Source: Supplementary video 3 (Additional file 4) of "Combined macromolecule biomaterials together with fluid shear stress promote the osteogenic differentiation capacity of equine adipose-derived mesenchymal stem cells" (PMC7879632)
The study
The authors grow mesenchymal stem cells from horse subcutaneous fat with scaffold materials, either porous collagen/gelatin CultiSpher-S microcarriers (MC) or granules of a silica-collagen xerogel (B30, or B30Str with strontium), and test how the materials and mechanical stimulation affect cell viability, adherence, migration and bone-forming differentiation.

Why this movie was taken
It is one of three live recordings of cell-biomaterial complexes. Cells and material were first cultured together for 4 days in growth medium, either static or in a rotating bioreactor; non-attached cells were removed, and complexes were placed in a dish, incubated for 1 h and filmed. Single panel, transmitted light (it looks like phase contrast), no fluorescent marker. The large central body is presumably the complex. The file does not say which material or culture condition is shown. The methods give one image every 15 min for up to 72 h; the interval and length of this file are not confirmed. No clock or scale bar.

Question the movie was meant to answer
How do the cells on and around the biomaterial behave over time after the complex is placed in a dish?

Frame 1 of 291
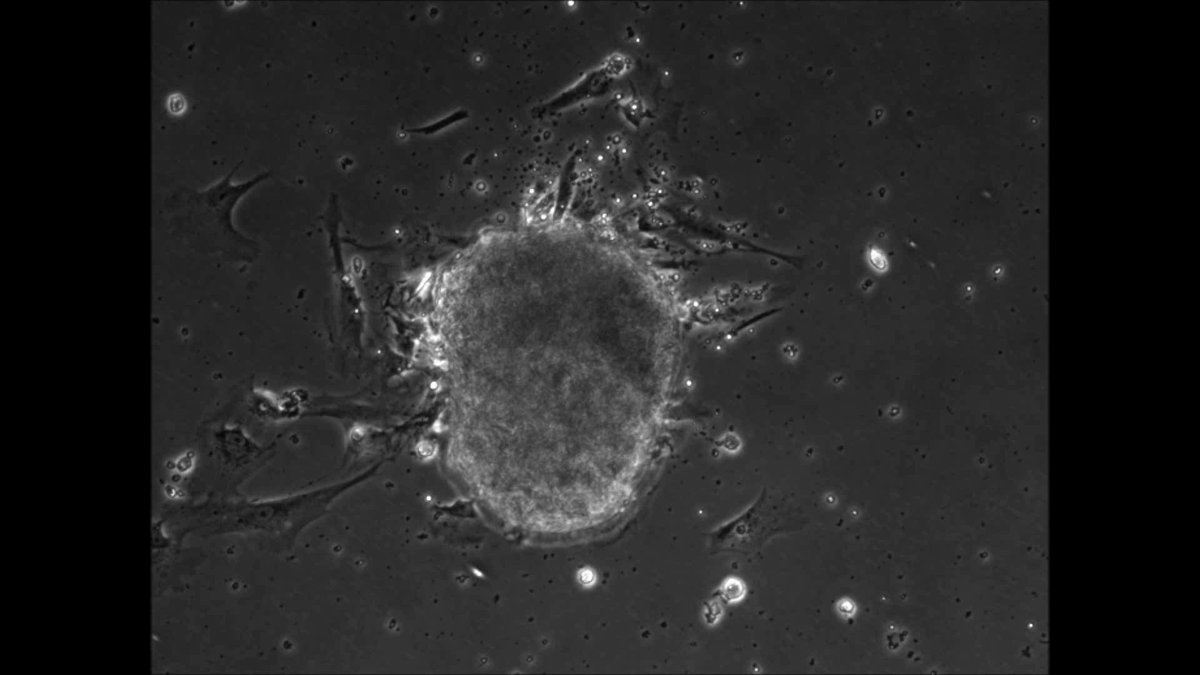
Fat-derived mesenchymal stem cells from a horse are leaving this scaffold particle and settling on the dish. The recording appears to continue Additional file 3, which ends on almost the same scene: there the particle starts with hardly any spread cell around it, and cells spread out from its flanks. In other work, such cells bind collagen or gelatin through integrins, pull on it with actomyosin, and crawl by extending a lamellipodium, gripping, and retracting the rear. The dish is a second adhesive surface, so the recording tests whether cells stay on the material, leave it, or return.

Here, elongated cells fan out from the upper, left and right flanks of the central body, several still touching it, while a few well-spread cells lie separately on the dish. Their long tapered or triangular shapes show firm adhesion and polarisation. A thin, smooth layer along the lower margin is probably cells and matrix wrapped around the scaffold. The grainy interior is too thick to reveal cells inside, and its texture cannot securely identify the material.

Several round, refractile bodies nearby had already stayed put for hours in the earlier film, so they are more likely dead or inert than dividing. A dark rod above the upper left shoulder is a piece of tail left there by a migrating cell. Small granules around the upper outgrowth may be cell debris or shed scaffold.

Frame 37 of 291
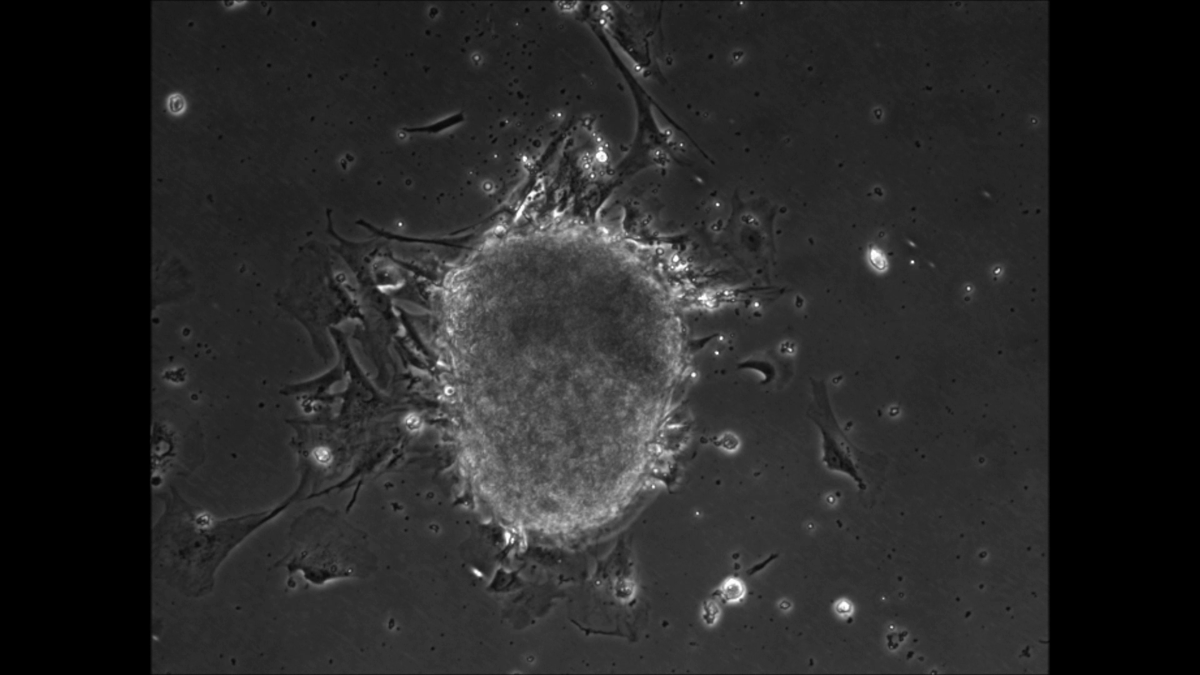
The stem cells are extending their outgrowth to nearly the whole scaffold perimeter, including the lower side where few had left before. The smooth lower layer partly gives way late in the interval: short, spiky protrusions appear on both lower flanks and spread cells lie beneath it, while a smooth rim still bridges the margin between them. Part of this coat was therefore probably living cells that loosened neighbour contacts and gripped the dish.

Motility is high but not only outward: one isolated cell leaves the field on the left, another wanders farther to the right, and many flank cells reshape while still tethered. The body also tapers toward its lower end. Combined actomyosin pull could be deforming a compliant carrier or tightening its cell coat, though slight tilting could look similar.

Several round bodies stay fixed while neighbours travel whole cell lengths, so those are probably dead or inert rather than dividing. The lower round one is first drawn up to the scaffold margin as a lamella spreads past it, then moves back out over that newly spread cell, as expected if the cell drags it.

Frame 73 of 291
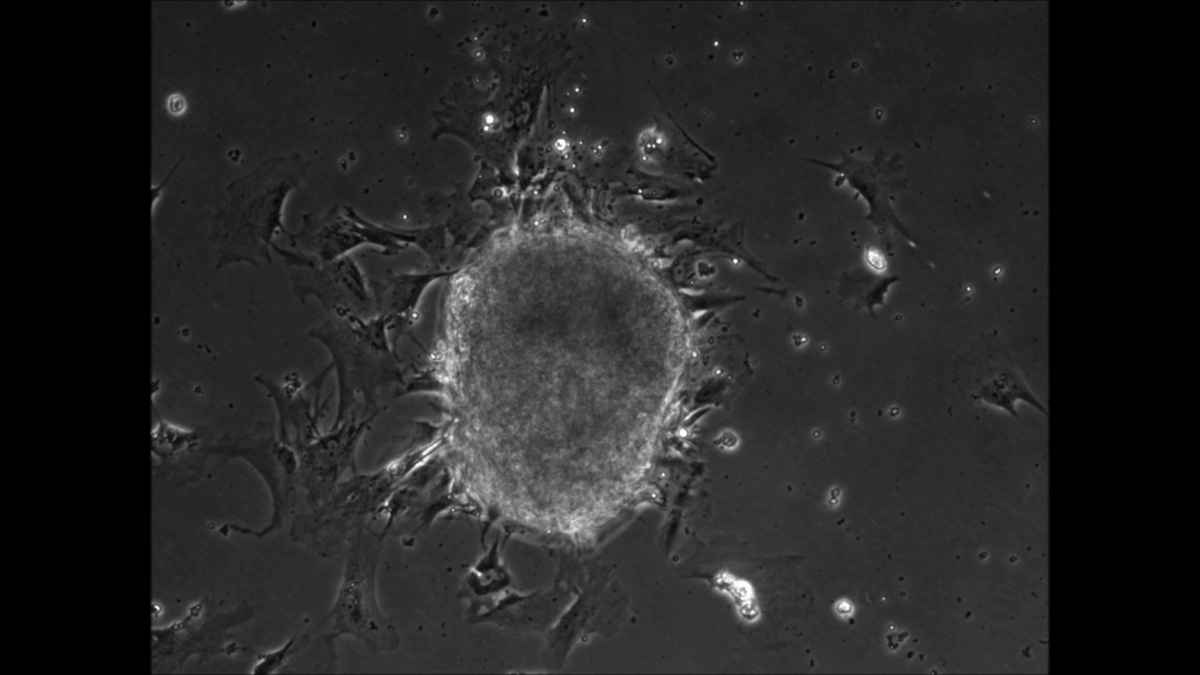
The stem cells are now turning tethered outgrowth into true departure. At the lower end, a compact refractile clump at the scaffold edge extends onto the dish and flattens into a branched cell, still tied back by a narrow strand. That order suggests a new leading edge gripped first while the rear adhesions lagged. From the upper right flank, one spread cell detaches and travels steadily away; a small crescent-shaped cell and the isolated wanderer also move outward. Cells still ring the scaffold, and the smooth lower coat still bridges part of the margin. I see no clear division.

Some tails tear instead of retracting. A cell leaving the top of the field stretches a long tail, then breaks from it, and the strip stays fixed on the dish; in other migrating cells, long retraction fibres are also left behind (PMC9786993). The older tail piece above the upper left shoulder suddenly balls up, from dark rod to refractile sphere between successive images, and is then overrun by a spreading cell. Some refractile bodies are therefore cell fragments, not whole cells.

Two refractile bodies near the lower right stay put, then cluster over a spread cell that advances on them already bearing its own body. It probably crawled beneath and swept them up.

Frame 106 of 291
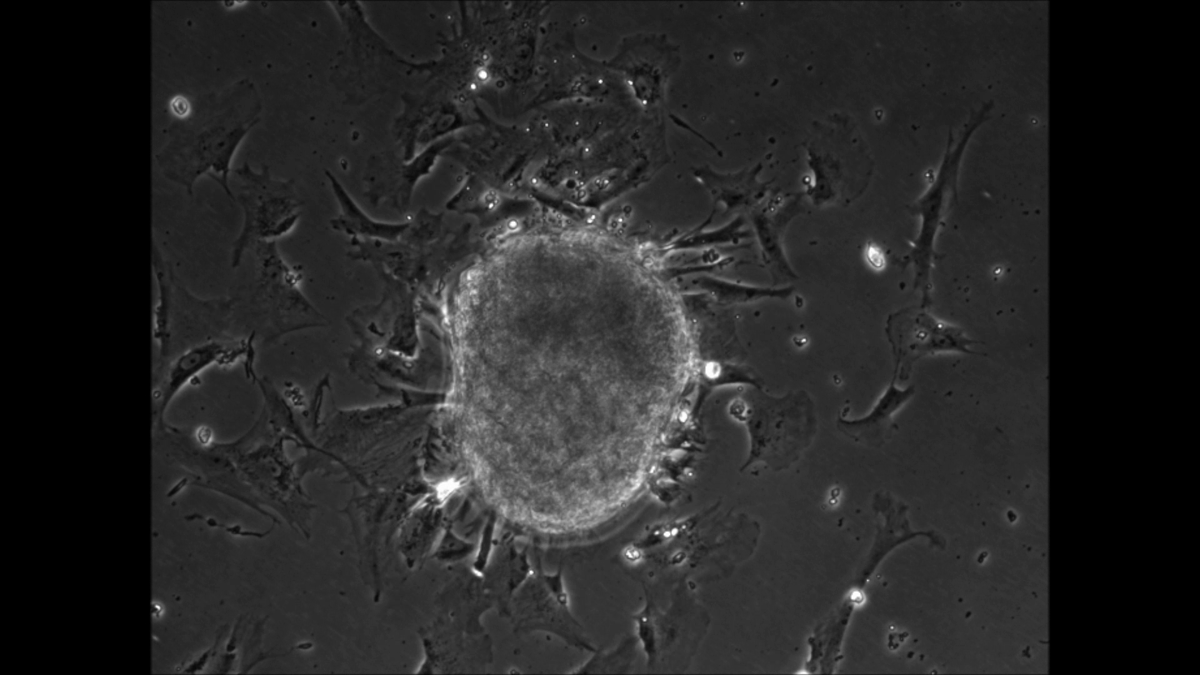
The stem cells are now spreading into a broad outgrowth and remodelling their pull on the scaffold. Above it, the crowded upright cells give way to flat, separate cells on the dish; at the lower right flank, a compact granular cell fans out into a wide lamella. The tapered lower end rounds up early in the interval, and a smooth rim again spans that margin. Release of adhesions pulling the tip downward would explain this recoil, though slight tilting remains possible.

Away from the scaffold, migration looks exploratory. The isolated wanderer on the right loops and doubles back, ending in apparent contact with a cell that has stretched into a long spindle. That cell leaves its refractile neighbour behind, so the body is probably inert. The refractile cluster at lower right travels out of view with its cell, favouring carriage over respreading.

A round bright cell newly seen on the right flank may be dividing, detaching or dying.

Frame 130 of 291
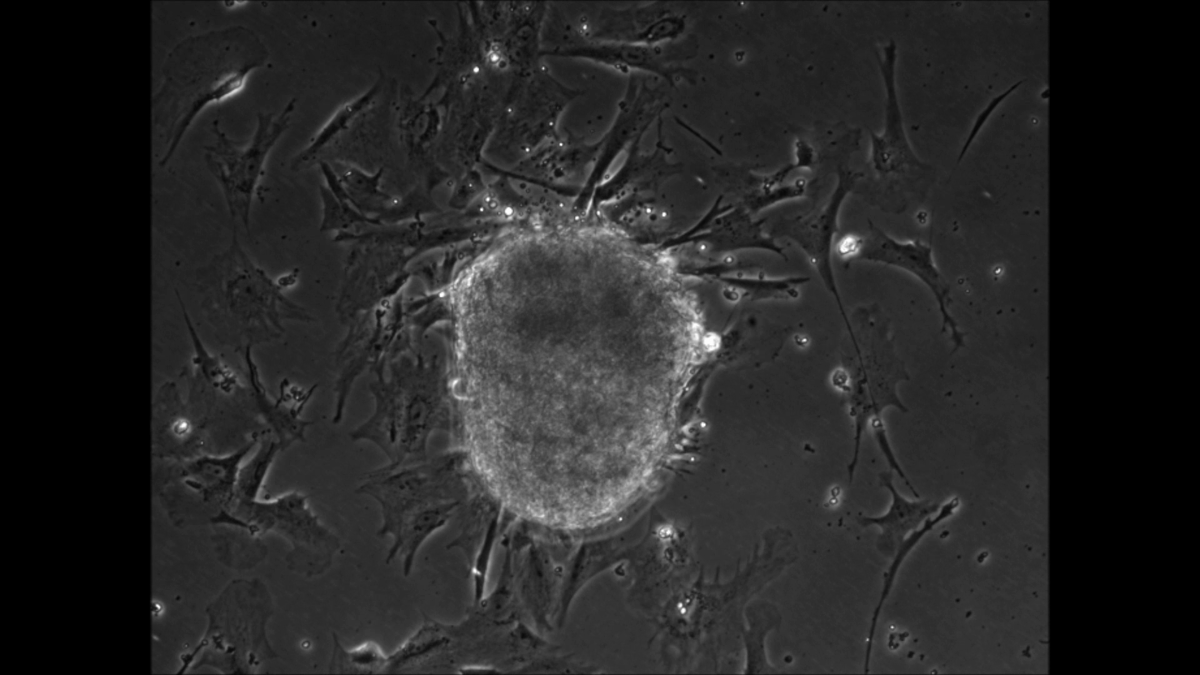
The stem cells are continuing to move out while reshaping what stays attached. At the lower left flank, the bright compact clump loses height and disappears as broad, flat cells occupy the nearby dish. The scaffold again narrows below, with angular shoulders above, so changing traction remains more likely than one-way contraction; slight tilting is still possible.

The fan-shaped cell on the right flank crawls away with its round refractile body, strong support for passive carriage. The wanderer climbs to the refractile body that the spindle left behind, shifts it by about a body width, and draws out a long tail toward the small crescent cell. Its front probably advances faster than its rear adhesions release. The far-right spindle also thins until its tail breaks, leaving a tapered strip apart from its main body.

At the far upper left, a crawling cell overruns a round refractile body that had been immobile since the start. The body loses its bright halo between successive images and becomes a dark granular patch beside the cell's nucleus. Flattening beneath the cell or uptake would explain this; mesenchymal stromal cells can engulf dying cells (PMC10349065). Respreading of a live round cell is less likely after so long at rest.

The bright round cell on the right flank stays single and round throughout, making division less likely; it is probably loosely attached or dying.

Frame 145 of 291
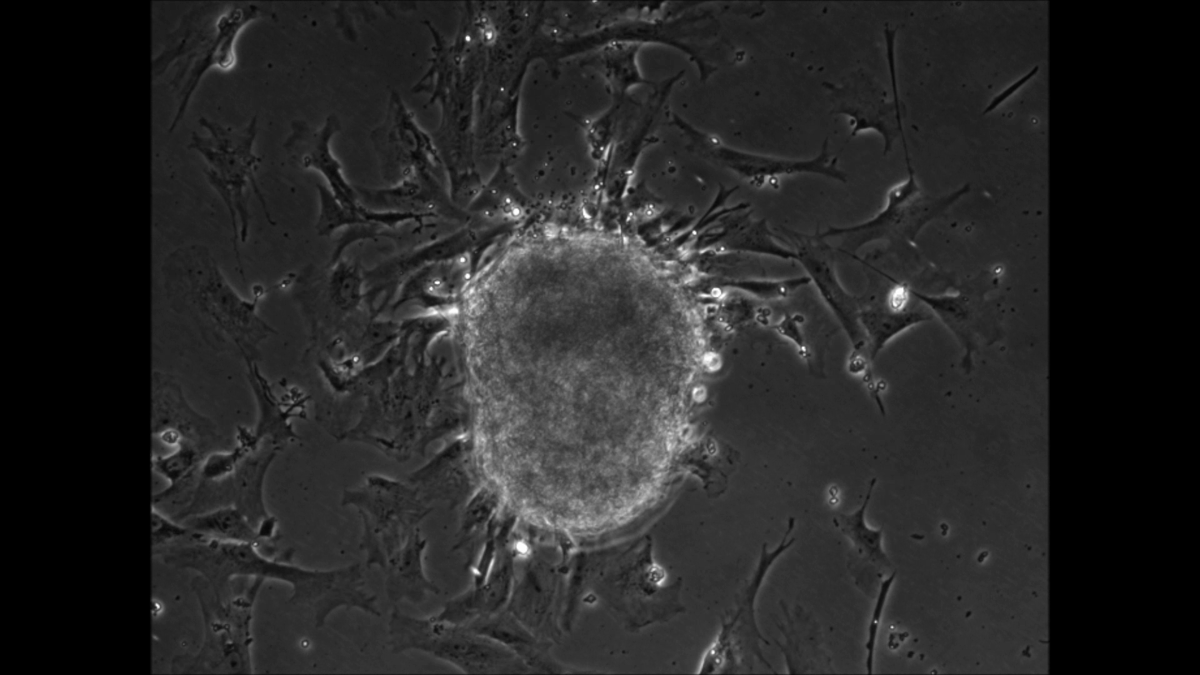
The stem cells are still leaving the scaffold, and their traction cycle is now clear on the right side. At the lower right flank, a compact granular cell bulges from the edge, then flattens into a ruffled fan while its base stays attached. Just above, another granular cell moves onto the dish and draws into a compact triangle.

The wanderer reverses. Its long tail persists through much of the interval, then its broad body moves down along the tail, which shortens late on. The old rear therefore becomes the front, and the cell meets the fan-shaped cell lying across its path and ends with that cell's refractile granules at its own tip, as if the cargo had changed carrier. The larger refractile body is displaced outward alongside a neighbouring spread cell, again suggesting passive carriage. A cell that had ventured beyond the upper right outgrowth also turns back toward the scaffold, drawing out a long tail behind it.

The round cell on the right flank is no longer alone. A smaller round body appears beside it as the spread cell below withdraws, so rounding or detachment of that cell is as plausible as division.

The scaffold becomes more evenly oval and shifts toward its right flank by about a twentieth of its width, consistent with changing traction.

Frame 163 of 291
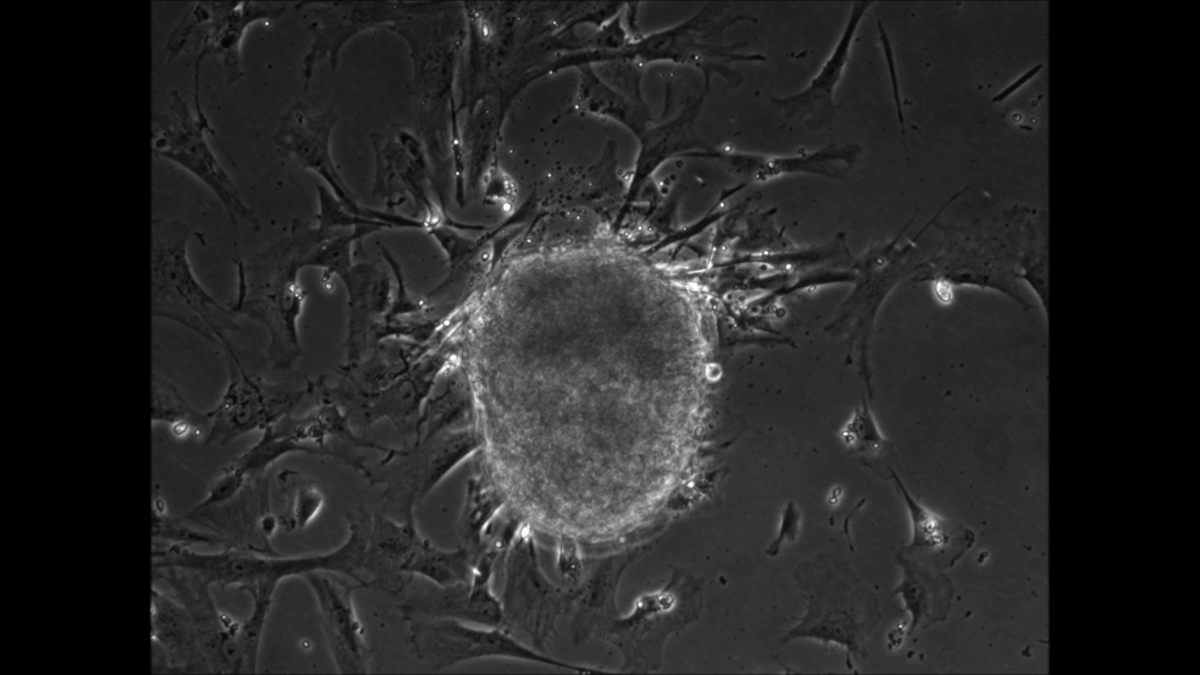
The stem cells are both leaving the scaffold area and moving back toward it. Off the right flank, the wanderer, now a spindle carrying refractile granules, creeps outward on a thinning tail anchored in the outgrowth; midway the tail frees and shortens, and the cell then travels quickly away. The compact granular cell behind it takes nearly the same path. It could be following matrix or membrane left by the leader, although one shared route is weak evidence.

The cell returning from beyond the upper right outgrowth spreads back to meet the other cells there, probably exploring rather than following an outward cue. Its long tail thins to a beaded thread and breaks, and a dark, immobile strip stays where the tail had been anchored: adhesions there outlasted the membrane link. The similar far-right strip also stays fixed, as expected of an abandoned tail.

At the lower right flank, the ruffled fan draws back into a compact cell, an aborted departure. The smaller round body disappears while the larger persists, leaving division unsupported.

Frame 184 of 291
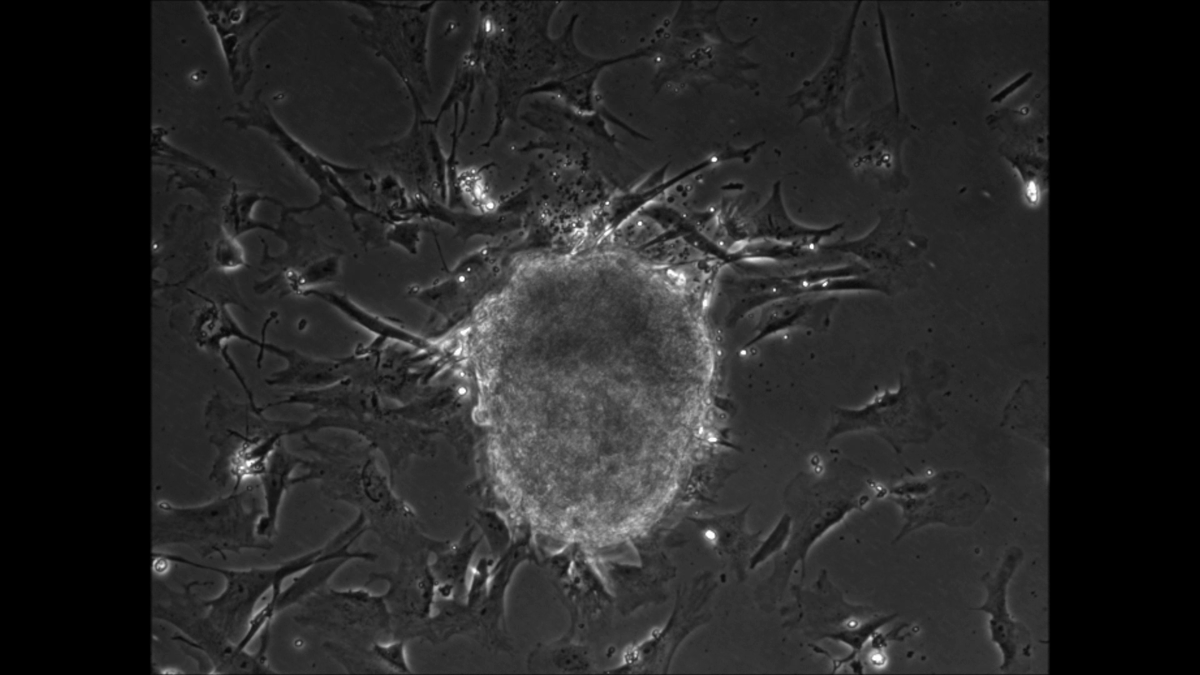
The stem cells are shifting where they pull on the scaffold. The smooth lower coat again splits into pointed cells that fan onto the dish. Late on, a taut smooth edge forms along the upper right flank, beneath cells stretched outward from the shoulder. Neighbours probably share tension across that edge, so the cell coat is being remodelled, not steadily lost.

Dispersal continues on the right. The cell that had linked the outgrowth to the compact granular cell narrows, releases and crawls away, while the compact cell respreads. Another broad cell carries its refractile body outward. A newly spread cell beside the lower right margin suggests another departure.

Above the upper left shoulder, a granular cell quickly becomes a cluster of bright blebs and never respreads or splits, which fits death better than mitosis; gathered debris is possible. The persistent round body on the right flank slides downward and is no longer recognisable at the end. Its fate is unresolved.

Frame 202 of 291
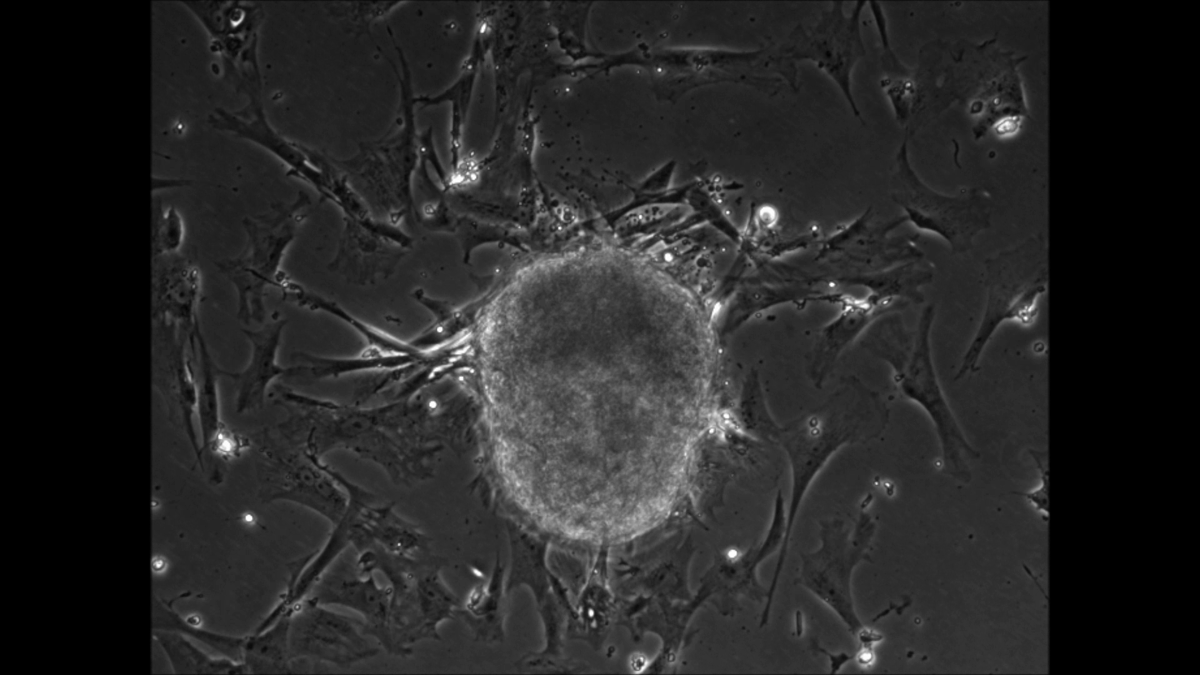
The stem cells are still moving out, but at least one in the upper right outgrowth is probably dying. A spread cell there quickly becomes a blebbed, hazy body and then a compact refractile sphere. It stays single and never respreads, so mitosis is less likely, though simple detachment is possible. The bleb cluster above the upper left shoulder also fails to respread, and shrinks, supporting death there.

Nearby, the broad cell at the outgrowth's tip pulls free and moves outward on a thin tail. Farther right, an incoming cell carrying refractile granules touches another migrating cell; they then separate, and both become narrow spindles. In fibroblasts, contact can collapse protrusions and redirect movement; this single encounter only suggests that.

Around the scaffold, cells keep redistributing tension. The spiky lower cells give way to a smooth rim, below which a granular cell remains tied by a strand, while left-flank cells draw into a taut bundle converging on the margin. The scaffold's overall shape hardly changes, so these pulls probably roughly balance.

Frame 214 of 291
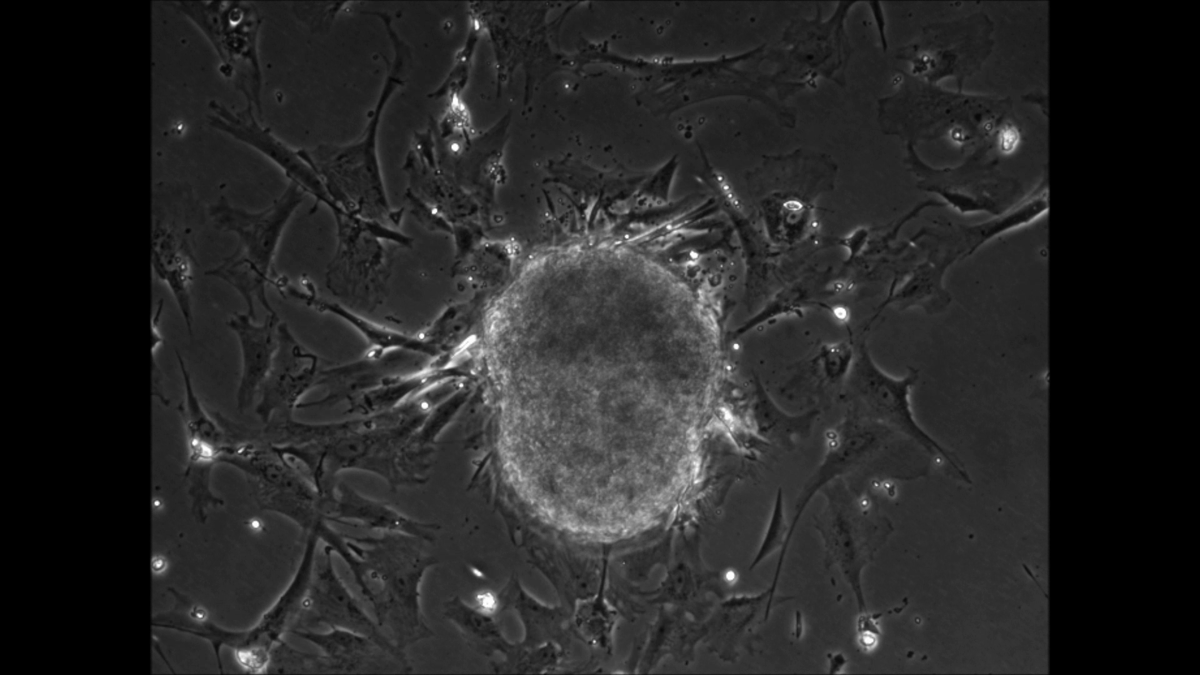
The stem cells are redirecting their pull around the scaffold while continuing to migrate in several directions. Left-flank cells draw the margin out, then it rounds back late as their converging strands rearrange, which fits adhesions releasing stored tension. Over the upper right shoulder, cells align into straight, taut processes, and a granular cell at the top moves sideways toward the upper left shoulder, so outgrowth is not simply radial.

The probably dying sphere in the upper right outgrowth flattens to a bright oval, and a broad cell fans out around it. That cell's nucleus is visible apart from the bright oval, so a neighbour crawling beneath a dead body fits best, though respreading of the rounded cell is not excluded. The bleb cluster above the upper left shoulder travels outward with an elongated cell, which suggests carriage of debris.

On the right, the granule-bearing spindle migrates toward the field edge on a long tail, while the spindle it had met broadens back toward the scaffold. Its narrow form was evidently transient.

